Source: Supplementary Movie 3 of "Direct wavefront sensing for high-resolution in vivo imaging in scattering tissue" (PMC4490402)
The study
The authors measure how brain tissue distorts light, using a near-infrared fluorescent "guide star" made inside the tissue, and reshape the laser beam with a deformable mirror (adaptive optics, AO). They test this in the cortex of living mice.

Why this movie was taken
It is the test on spontaneous neuronal activity, with no visual stimulus. Neurons of a transgenic mouse (Thy1-GCaMP6s line GP4.3) express the calcium indicator GCaMP6s (shown in grey, brighter when calcium rises). The dye ICG was injected into the cortex to provide the guide star. Two-photon time-lapse images, 500 µm below the brain surface (pia). Top row: location A; bottom row: location B. Left: objective correction ring only; right: correction ring plus AO, with the correction measured at the imaged location. It is not stated whether left and right were recorded at the same time, so single events may not match between them. The printed clock runs from 0 to 319 s, about 1 s per frame. Scale bar 10 µm.

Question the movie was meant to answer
What spontaneous calcium activity can be seen at this depth, and does it look different with and without AO?

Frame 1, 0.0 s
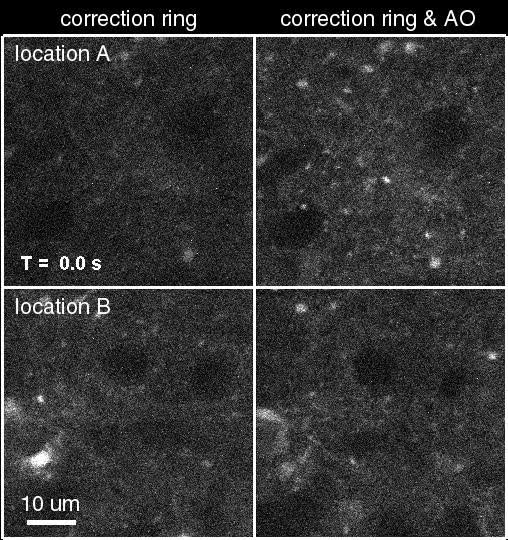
The system is the deep neuropil of living mouse cortex: packed dendrites, axons, spines and boutons running between cell bodies. At 500 µm this is probably around layer 5, and in this line the Thy1 promoter drives GCaMP6s mainly in pyramidal neurons. When a neuron spikes, calcium enters through voltage-gated channels, and synaptic input can add local entry through NMDA receptors. GCaMP6s binds that calcium and brightens. In shallower cells of this line its signal halved in about 0.4 s after visual responses, with wide variation between cells (PMC4177405), so at one frame per second many events may fill only one or two frames. With no stimulus, the movie probes the circuit's own activity.

Most of the tissue now looks quiet, with dim, diffuse neuropil around dark, roughly 10 µm gaps that are probably unlabelled or weakly expressing cell bodies, although some could be vessels. In location A, AO resolves many micrometre-sized puncta, likely boutons, spines or neurites cut across, that are faint or absent without it. At the edge of location B, a soma appears with AO as a bright rim around a darker centre, as expected when GCaMP stays out of the nucleus; without AO only a bright patch of it shows. The bright process near it is much dimmer with AO, so it was probably caught in different calcium states. One frame cannot separate high calcium from high expression.

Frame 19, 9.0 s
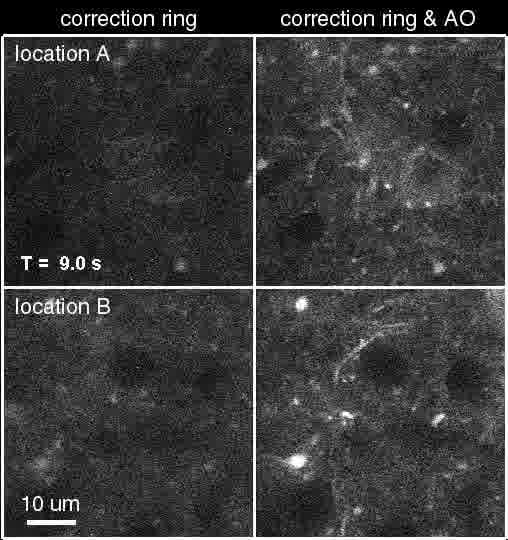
The neuropil moves from near silence into a run of calcium events. In location A with AO, haze and a few neurites rise by 3 s and an oblique process shows at 4 s. By 5-6 s a curved segment, a descending neurite and bright segments between them light together around a hazy patch; they peak at 7-8 s and are fading at 9 s. Because these segments rise and fall as one over about 5 s, they are probably proximal dendrites of one pyramidal cell, or a co-active group, kept bright by repeated spikes back-propagating into the branches. Other neurites last only 1-3 s, which fits short bursts in dendrites or axons, and the haze probably sums many unresolved fibres. However, the dark gaps change size and position, so tissue motion probably carries some branches in and out of focus.

In location B, the bright process seen without AO dims by 3 s, and its AO counterpart flares at 9 s with a neurite curving past a dark cell body. This supports changing calcium rather than fixed expression. The soma rim has also faded, through falling calcium or motion. Without AO, only fainter, blurred activity shows, such as location A's neurites at 3 s.

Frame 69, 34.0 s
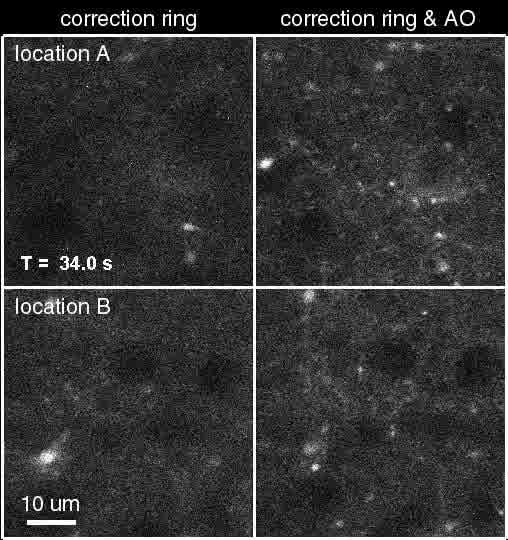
Activity stays sparse, but it now includes a cell body as well as neurites. In location A with AO, a soma flashes around its dark nucleus at 17 s and is faint again by 19 s. It bursts again near 30 s: without AO it jumps to a bright ring with a long process at 29 s, and with AO it peaks at 30 s and fades step by step until 33 s. This fits a spike burst loading the soma with calcium, then clearance by pumps and buffers. Some of the haze I assigned to fibres at 9 s was probably this soma. The converging neurites also light again at 26-28 s.

In location B, a spot beside a dark cell flares at 11-12 s in both views and decays over about 4 s, a calcium-like course, probably in a process crossing the plane. With AO, a trunk-like spot flares at 26 s with a descending process and, nearby, a branched neurite, then drops by 27 s. The spot is probably a dendritic trunk seen end-on, its neighbours branches of the same or a co-active cell.

The 26 s flare lacks a counterpart without AO, and the tissue's jitter does not match between the views, so they were probably recorded separately. The matches near 12 and 30 s would then be chance or shared timing.

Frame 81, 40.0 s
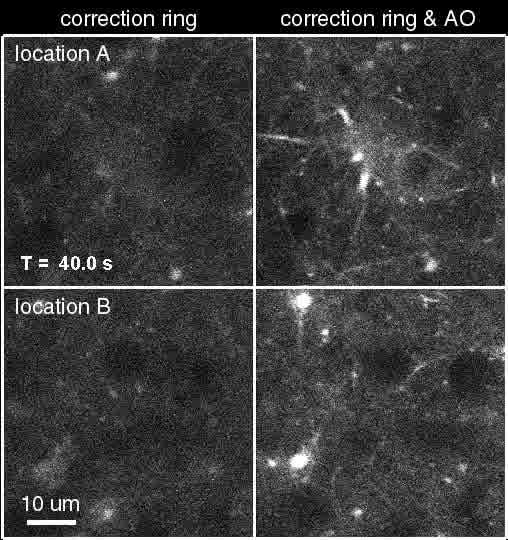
Location A enters its strongest burst so far. With AO, fine branches appear at 36-37 s, and by 38 s thick and thin neurites converge on a hazy, soma-sized patch. They are the group seen at 5-9 and 26-28 s, probably the proximal dendrites of one pyramidal cell whose spikes back-propagate into several branches, though co-active neighbours could contribute.

At 39 s these neurites lose more than half of their rise while the neighbouring ring-shaped soma, about 13 µm from the patch, and a neurite ending in a bright swelling appear; at 40 s the first pattern returns almost unchanged. Calcium could fall and refill between two bursts in that time, but the swap of whole structures makes a brief shift of the tissue in depth more likely, perhaps with breathing. The same soma also appeared at 35 s and was lost at 36 s.

In location B with AO, the trunk-like spot, another spot with a descending process and a curved neurite brighten together at 40 s, suggesting one cell or shared drive.

Without AO, location A's main neurites and the swelling show at 39 s, but location B's flare is absent, in keeping with separate recordings.

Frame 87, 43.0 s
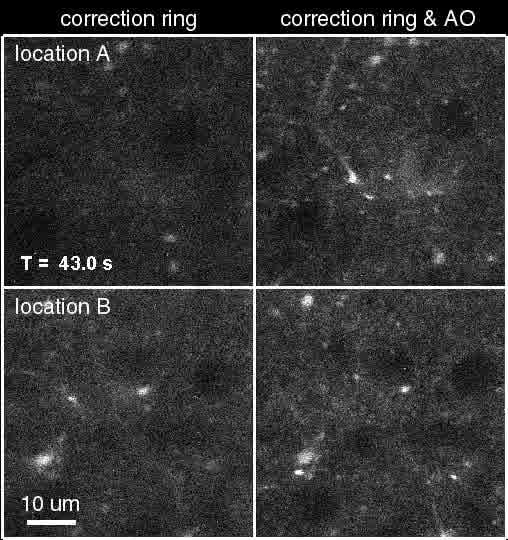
The burst subsides in both locations. In location B with AO, the trunk-like spots drop sharply between 40 and 41 s, while the curved neurite leaves a faint trace past the same dark cell body. With the plane roughly held, this is probably mostly calcium being pumped out and GCaMP6s releasing it, and the spots' lasting dim signal fits processes crossing the plane. Two compact spots brighten at 41 s, probably small processes or a bouton; one is the spot beside the dark cell that flared at 11-12 s.

In location A with AO, the converging neurites give way at 41 s to a granular patch by the soma and an oblique process, then at 43 s to a neurite with a bright swelling beside the soma, the same one seen at 31-32 s. Such a sudden swap suggests depth motion on top of falling calcium.

Without AO, that spot in B also rises at 41 s but peaks at 42 s, when its AO counterpart has already dimmed. The shared onset with a different course fits two separate recordings of one process that fires at similar moments.

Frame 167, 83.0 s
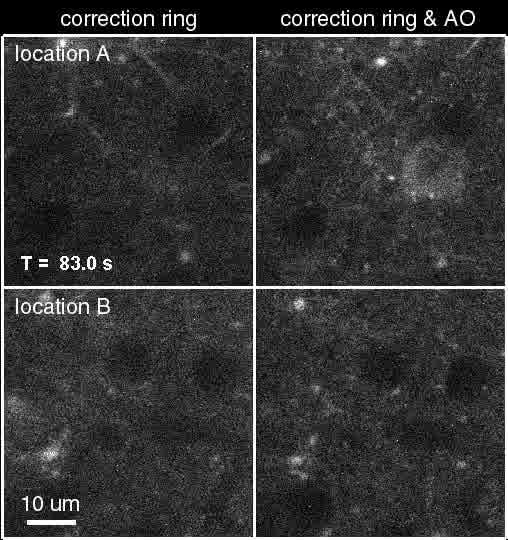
Location A fires one more strong sequence, then returns to brief, scattered events. At 50 s the familiar soma brightens, angular and bright without AO and hazy with it, beside a neurite with a bright swelling. With AO the converging neurites then flare at 51-52 s, nearly as strongly as at 38-40 s, and collapse by 53 s. They light more weakly at 60, 67-68 and 78 s, and at 68 s they show without AO too. This reuse of the same branches fits repeated bursts by one cell or a fixed group.

The soma is nearly lost with AO at 56 s, a dim ring at 70 s, and a brighter ring around a darker nucleus at 77 and 83 s, probably further spike bursts with some depth motion. Other neurites take turns: a thin beaded one, probably an axon with boutons, at 63 s, and a forked one, probably a dendrite, at 70 s. A punctum beside the soma stays visible, suggesting steady expression or resting calcium.

Location B's trunk-like spots stay lit but mostly subdued. With AO a descending neurite shows at 50 s, the spot beside the dark cell flares at 54 and 73 s, and an edge soma and branches brighten at 77 s. Without AO at 83 s, location A shows other neurites in place of the soma, as separate recordings would allow.

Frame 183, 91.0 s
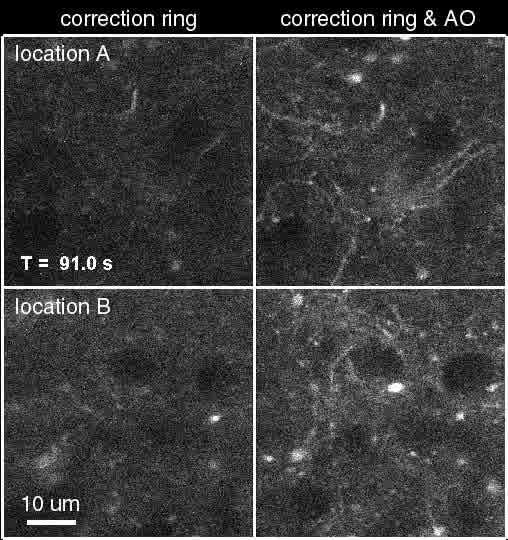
Location A's soma and neurites near it stay active in a new pattern. With AO, neurites including a nearly parallel pair converge at 91 s on a hazy, soma-sized patch close to the soma ringed at 83 s, so they are probably that cell's own dendrites, seen at another depth. The other converging group shows weakly at 88-90 s but is near rest at 91 s, so this is not its pattern replayed. The ring's loss by 84 s could be calcium clearance, which can be fast in this line (PMC4177405), or a small depth shift.

Location B with AO shows a brief rise in a branched neurite and many puncta at 86 s, then a stronger one at 91 s. The curved neurites around the dark cell body light up again, next to the very bright spot that also flared at 11, 21 and 41 s, probably a crossing process. Its return at one second past a ten-second mark hints at some regular timing.

Without AO, an edge soma in B is bright at 84-86 s and again at 89-90 s, then drops by 91 s, without an AO counterpart, so separate recordings remain likely. Yet A's short process and one of B's bright spots match across the views at 91 s.

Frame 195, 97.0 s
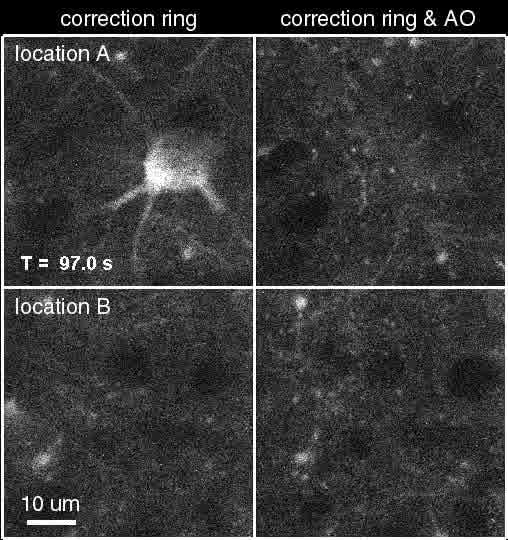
A pyramidal-looking neuron in location A fires what is probably a strong spike burst. Without AO, its soma and several neurites go from barely visible at 96 s to very bright at 97 s, with two thick processes, probably basal dendrites, and thinner ones leaving the cell body. Such a fast rise fits spikes opening calcium channels across soma and dendrites together, perhaps helped by a shift in focal depth. The dark cells and punctum around it show this is the soma seen earlier with AO.

The AO view shows only faint haze there at 97 s. Aberration correction should not hide so strong a signal, so this again favours separate recordings.

With AO, the neurites around this soma fade by 92 s, then two bright swellings with attached processes flash at 93 s. At 96 s the other converging group lights weakly as a column of bright segments. Location B's curved branches are lost by 93 s, while its very bright spot decays over about 3 s to near rest at 94 s, a course that fits calcium clearance, as the trunk-like spots stay lit.

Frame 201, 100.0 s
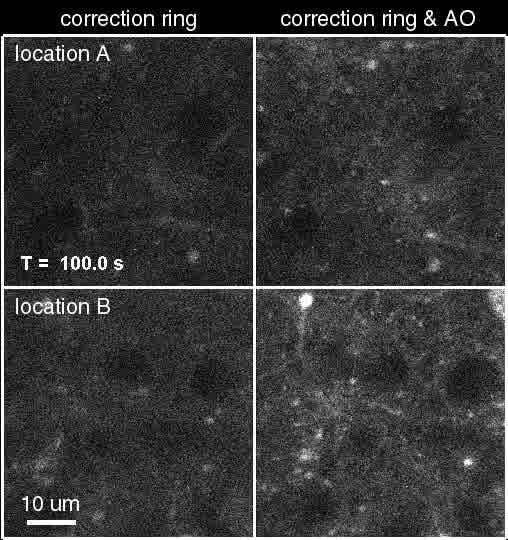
The pyramidal-looking neuron in location A comes out of its burst as activity moves to other processes. Without AO, the rise in its soma has halved by 98 s and its basal dendrites are almost lost, which fits faster calcium clearance in thin branches with more membrane per volume. By 99 s only faint haze marks the soma. In this line GCaMP6s can halve in under half a second (PMC4177405), so calcium clearance could explain most of this fall, although a depth shift may have sharpened it.

With AO, location A shows a long, finely beaded neurite, probably an axon or spiny dendrite, among many puncta at 98 s. It is gone by 99 s, replaced by a bright swelling with a descending process and fine curled branches, which are largely lost by 100 s.

Location B with AO flares at 100 s: the trunk-like spots, a descending process, a short neurite and a probable edge soma brighten together, suggesting shared drive. The flare is absent without AO, again favouring separate recordings.

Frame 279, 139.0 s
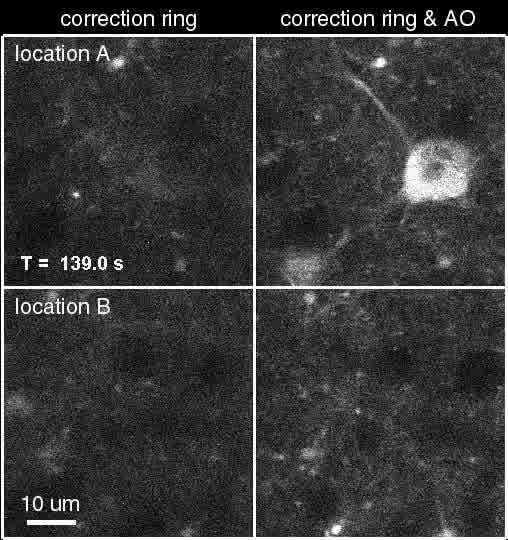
A pyramidal-looking neuron in location A now fires what is probably its strongest burst yet in the AO view, lying where earlier notes placed the ringed soma. At 139 s its roughly 13 µm soma is intensely bright around a dark nucleus, with a long dendrite and a thinner process leaving it. It had flashed more weakly with AO at 101 s, and without AO at 133 s with several branches. A second, hazier soma-sized patch with its own process also lights up near the dark cell, so the two cells may share input, though a chance overlap or a depth shift is possible.

Before this, the converging neurites fired again and again with AO, at 107-109, 119-120, 128-129 and 137-138 s. Earlier bursts came near 27, 38, 51 and 68 s, so the group tends to light toward the end of each ten seconds. In location B the bright spot beside the dark cell flared at 101, 121 and 131 s, again one second past ten-second marks. Purely spontaneous firing need not be so regular, so some timed drive or body rhythm may pace both.

In location B with AO, an oblique neurite lights at 120 s, and the trunk-like spot flares with two short neurites at 126 s, without the edge soma, so its pairing with that soma at 100 s was not fixed.

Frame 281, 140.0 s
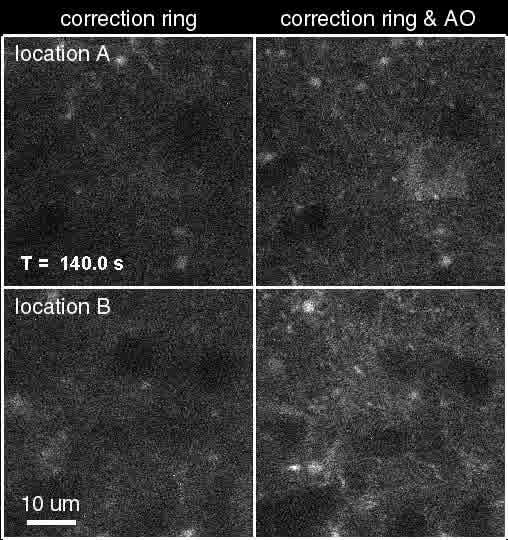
The bright neuron in location A falls quiet almost as fast as it fired. In the AO view, its intense soma drops to faint haze within one second, losing about nine tenths of its rise, its dark nucleus is no longer distinct, and its long dendrite is lost. With the half-decay near 0.4 s reported for this line (PMC4177405), calcium clearance could produce most of that fall, and the field around the cell keeps its place, so a depth shift is possible but not needed. A nearby punctum hardly changes, so the whole image did not simply dim. The second soma-sized patch disappears at the same time, so the two cells could have fired together, or one slip in depth could have hidden both.

Location B with AO becomes more active: neuropil haze rises, two neighbouring spots flare, and fine processes light up near the dark cells, probably many weakly active fibres. Its plane has also changed somewhat, with a sideways slide of about 1 µm, so some of these fibres may have moved into focus.

Without AO, little changes.

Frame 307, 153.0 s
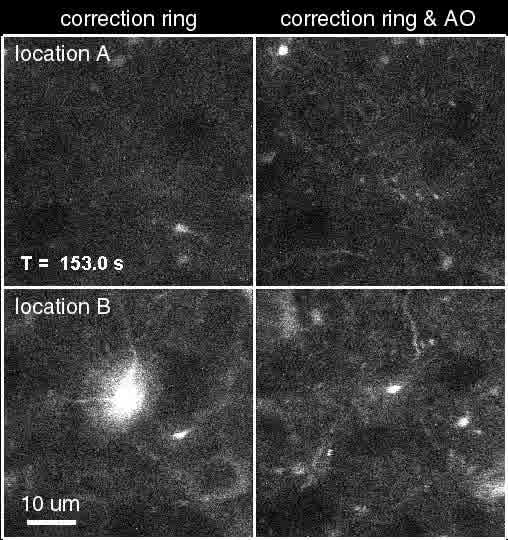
Location A's converging group fires its longest burst so far. With AO its neurites light at 141 s and stay bright around the hazy patch until about 150 s, dipping at 144 s and recovering at 145-147 s. Repeated spike bursts probably drive this, with some depth motion. At 148 s the patch and the familiar soma appear side by side, about 13 µm apart, so they are probably two cells. By 151 s branched neurites and the soma remain, and by 153 s only puncta and a thin process do. Without AO, a punctum beside a thin process brightens at 153 s.

In location B without AO, several compact spots flash together at 141 s, and the spot beside the dark cell flares with a soft glow at 152 s. At 153 s an intensely bright soma appears there with two processes, near a dim, ring-shaped cell. A large burst could contribute, but landmarks, including dark cell bodies, change in both B views while location A's persist. The imaged tissue has therefore probably shifted, bringing into focus a cell that usually lies just above or below the plane, so this brightness may partly be high expression.

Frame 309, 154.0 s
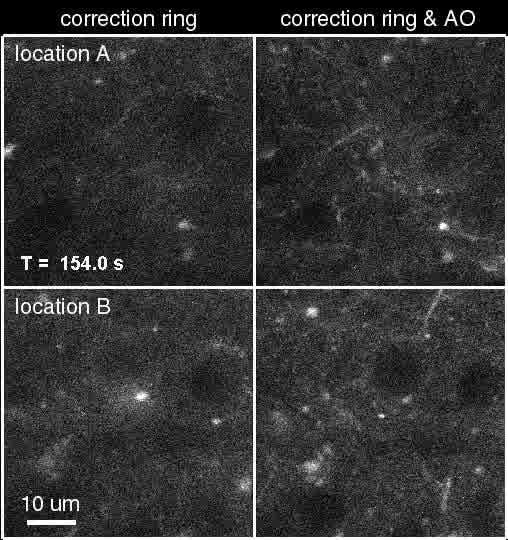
Location B's bright neuron disappears mainly because the tissue moves. Without AO, its roughly 10 µm soma and two processes give way within one second to a compact bright spot in faint haze, and the ring-shaped cell is lost. With AO, the neurites also change and distinct, rounded dark cell bodies stand out. Because the whole neighbourhood changes, this is probably a rebound from the 153 s shift. The spot is in the place where one flared at 152 s, just before the soma appeared, so it is probably this cell's dendrite, cut across just above or below the soma, though I cannot prove that.

Location A keeps its dark cells. With AO, a punctum with a thin descending process brightens and an oblique neurite appears, probably brief calcium events or a small depth change. The punctum and process resemble those seen without AO at 153 s, where the punctum persists but the process has faded. The two views thus probably show the same structure, and this one-second offset fits separate recordings, although differing focal depth could explain it.

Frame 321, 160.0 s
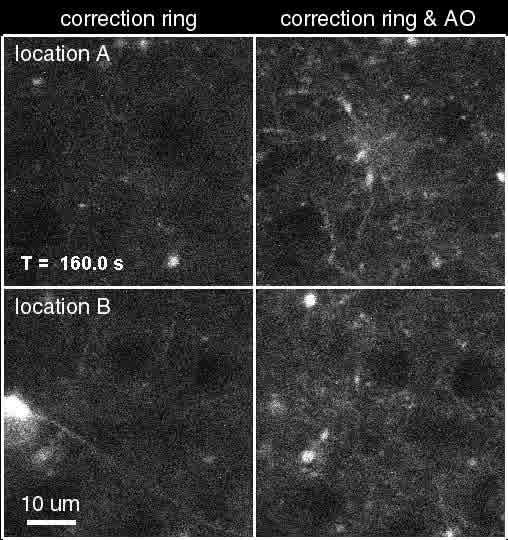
A neuron at the edge of location B probably fires a strong spike burst. Without AO, a hazy patch there at 157 and 159 s becomes an intensely bright, soma-sized body with a thin process by 160 s. The pair of dark cell bodies holds its place, so calcium entry explains this better than at 153 s, although a depth shift could add to it. With AO only a dim patch lies nearby.

In location A, the convergent neurites fire again. With AO, parts appear at 156 s, dim at 157 s, then flare at 158 s and peak at 159 s around the hazy soma-sized patch, before fading by 160 s. This reuse of the same branches supports repeated bursting by one cell or group, with depth motion perhaps interrupting it. The timing also fits the earlier habit of firing toward the end of each ten seconds.

Without AO, those neurites match at 158 s but are lost at 159 s, when a faint soma ring appears. Location B's short process also matches at 156 s. Such matches could arise even in separate recordings if the same ten-second timing paces both.

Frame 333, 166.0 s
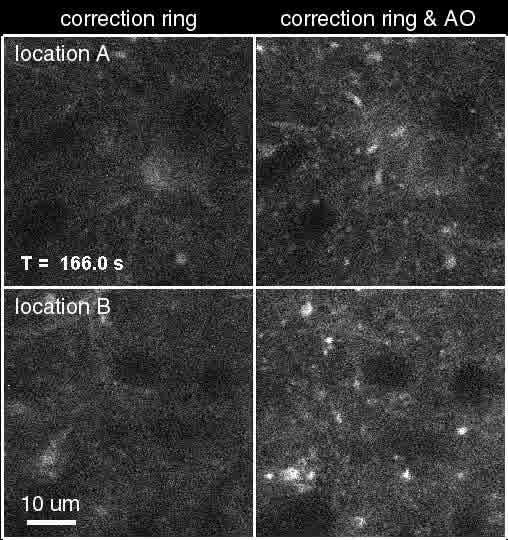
The burst in location B's edge neuron ends at a pace that calcium clearance could largely explain. Without AO, its thin process is lost by 161 s while the dimming soma remains, and the soma is nearly gone by 162 s. Nearby dark cell bodies hold their place, supporting my spike-burst reading, and thin branches usually clear first. With AO, a rounded patch in the same place brightens at 163 s and fades by 166 s, probably the same soma.

In location A with AO, a soma-sized patch near the dark cell flashes at 161 s and fades by 162 s. The familiar soma then stays hazy at 162-164 s. Without AO, it appears with arching processes at 163 s and returns dimly at 166 s, when the AO view regains parts of the convergent neurites.

Location B with AO shows brief neurites at 162 and 165 s, then scattered bright puncta at 166 s, perhaps boutons or spines. The trunk-like spot gives way to a cluster there, so some depth motion is likely.

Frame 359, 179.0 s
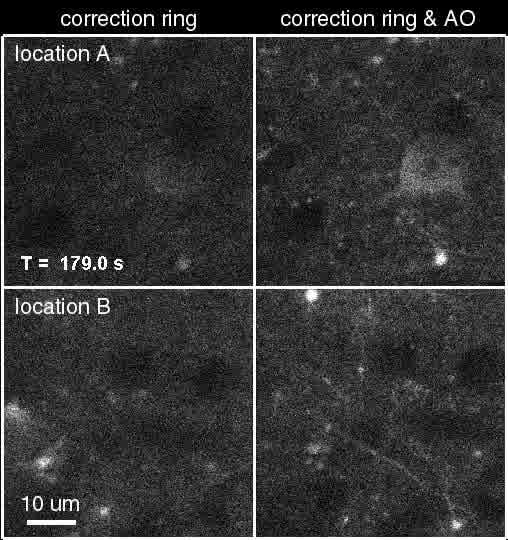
Location A's convergent group bursts again, then falls quiet as the familiar soma reappears. With AO, its neurites flare at 168 s, alongside a descending process, and are gone by 170 s. A thin curved neurite shows in both views at 171 s. A forked neurite, probably a dendrite, lights at 177 s, and by 179 s it has given way to a hazy, angular soma about 13 µm across and a brighter punctum. This swap may combine calcium rise with depth motion.

In location B without AO, an edge soma, probably the one that burst at 160 s, is bright at 168-170 s with a thin process, is lost by 172 s and partly returns by 179 s. With AO, a patch at the same place is dark at 170 s but bright at 171 s and again at 174-175 s, when the other view is dark, which again favours separate recordings.

The spot beside the dark cell flares at 171 s in both views, with many other fibres in the AO view, and decays by about 174 s. Its start, one second past a ten-second mark as before, strengthens the case for shared timing. At 178-179 s a long oblique neurite and a thin beaded one, probably an axon, show with AO while the lower trunk-like process brightens without it at 178 s.

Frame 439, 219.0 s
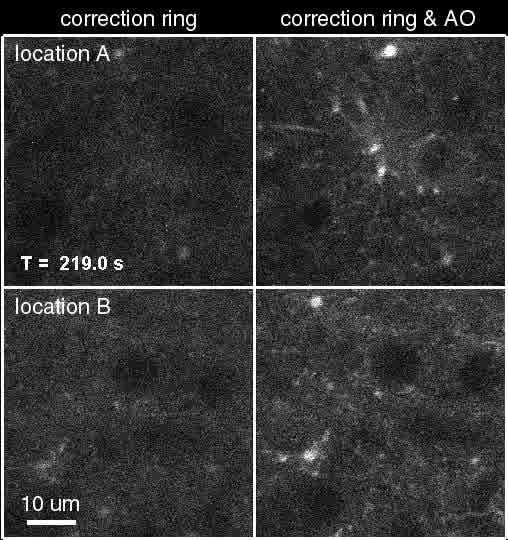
Both of location A's cells fire again. With AO, parts of the converging group show at 186-187 s, and the group bursts at 207-210 s and again at 219 s, with two intense segments, probably dendrites crossing the plane. Between these, the familiar soma brightens without AO at 191 s, and at 201 s it flares in both views; with AO its soma and the start of several dendrites light together, then fade within two seconds, as a short spike burst would. At 219 s a dark-centred ring lies beside the bright group near the soma's place, which supports two separate cells.

In location B, the spot beside the dark cell flares at 191 s in both views. Without AO it stays bright until 194 s, when a soft glow spreads around it, probably light from a soma just out of focus, so the spot is more likely that cell's dendrite than a bouton. With AO an oblique neurite returns at 199 s while the dark cells are sharp, so calcium activity now explains it better than refocusing. The lower trunk-like process persists and is moderately bright at 206 and 219 s, suggesting lasting expression plus calcium rises.

Without AO, location A's soma shows at 212 s, but the 219 s burst does not.

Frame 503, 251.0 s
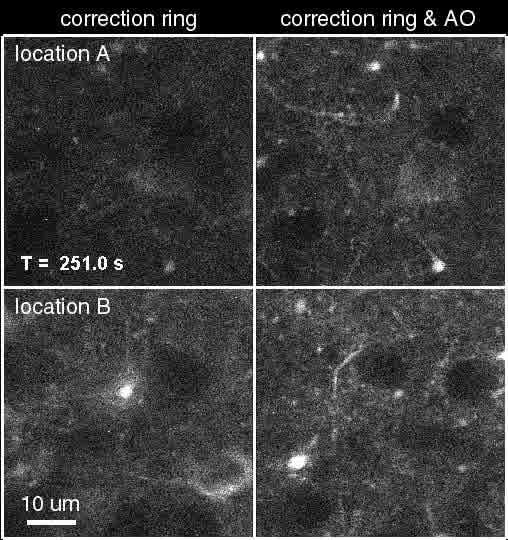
Location A's soma fires its strongest AO-view burst, matching that at 139 s. At 244 s the soma and several basal dendrites are intensely bright and the nucleus is masked; by 245 s about a fifth of the rise is left, and haze remains to 246 s, a graded fall that fits calcium clearance in this line (PMC4177405). The convergent group fires separately at 227-230, 238 and 249-250 s, and at 229-230 s it lies side by side with the ringed soma, supporting two cells. A punctum brightens with its thin process at 251 s.

In location B with AO, the lower trunk-like process, probably a dendrite, is dim at 235 s, jumps at 240 s, stays bright to 243 s, fades by 246 s and is intense again at 251 s. Parallel neurites flash nearby at 240 s, and a bent neurite lights beside a dark cell at 251 s. The dark cells stay in place, so calcium rises probably explain most of this.

Without AO, that process is bright at 236 and 239-240 s, and an edge soma is bright at 229 and 248 s. At 251 s the compact spot beside the dark cell flares with a glow, an edge soma's rim appears and the dark cells move, much as at 153-154 s, probably a partial return of that displaced plane. The AO view keeps its landmarks, which favours separate recordings.

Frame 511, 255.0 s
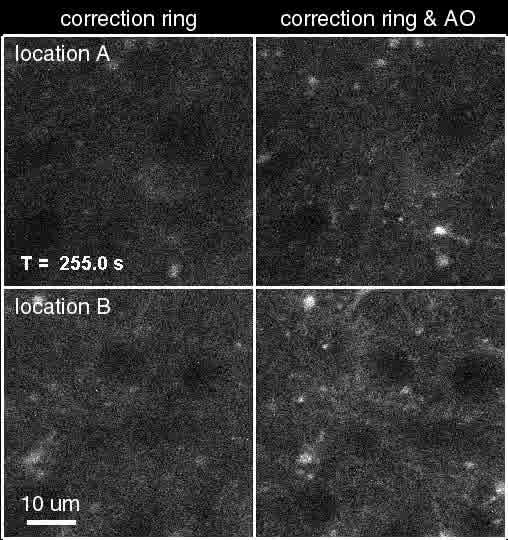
A neuron at the edge of location B probably fires briefly while the lower trunk-like process winds down. With AO, a thick, soma-like profile with a tapering process is intensely bright at 252 s, lost at 253 s and back, dimmer, at 254 s. Two short bursts could do this in an indicator that can halve within half a second, and so could depth motion, although the plane looks steady. The trunk-like process is bright at 251-252 s, drops mostly by 253 s and lingers slightly above rest, a course that calcium clearance could explain.

Without AO, location B's usual dark cells return by 252 s, supporting the brief tissue displacement I proposed at 251 s.

In location A with AO, a short curved neurite peaks at 252 s and nearly vanishes by 253 s; a swelling with a process flashes at 254 s, while the soma's haze fades. That neurite and the spot beside a dark cell in B both have matches without AO at 252 s, though the neurite outlasts its AO counterpart. If the recordings were separate, such matches would have to come from shared timing or chance.

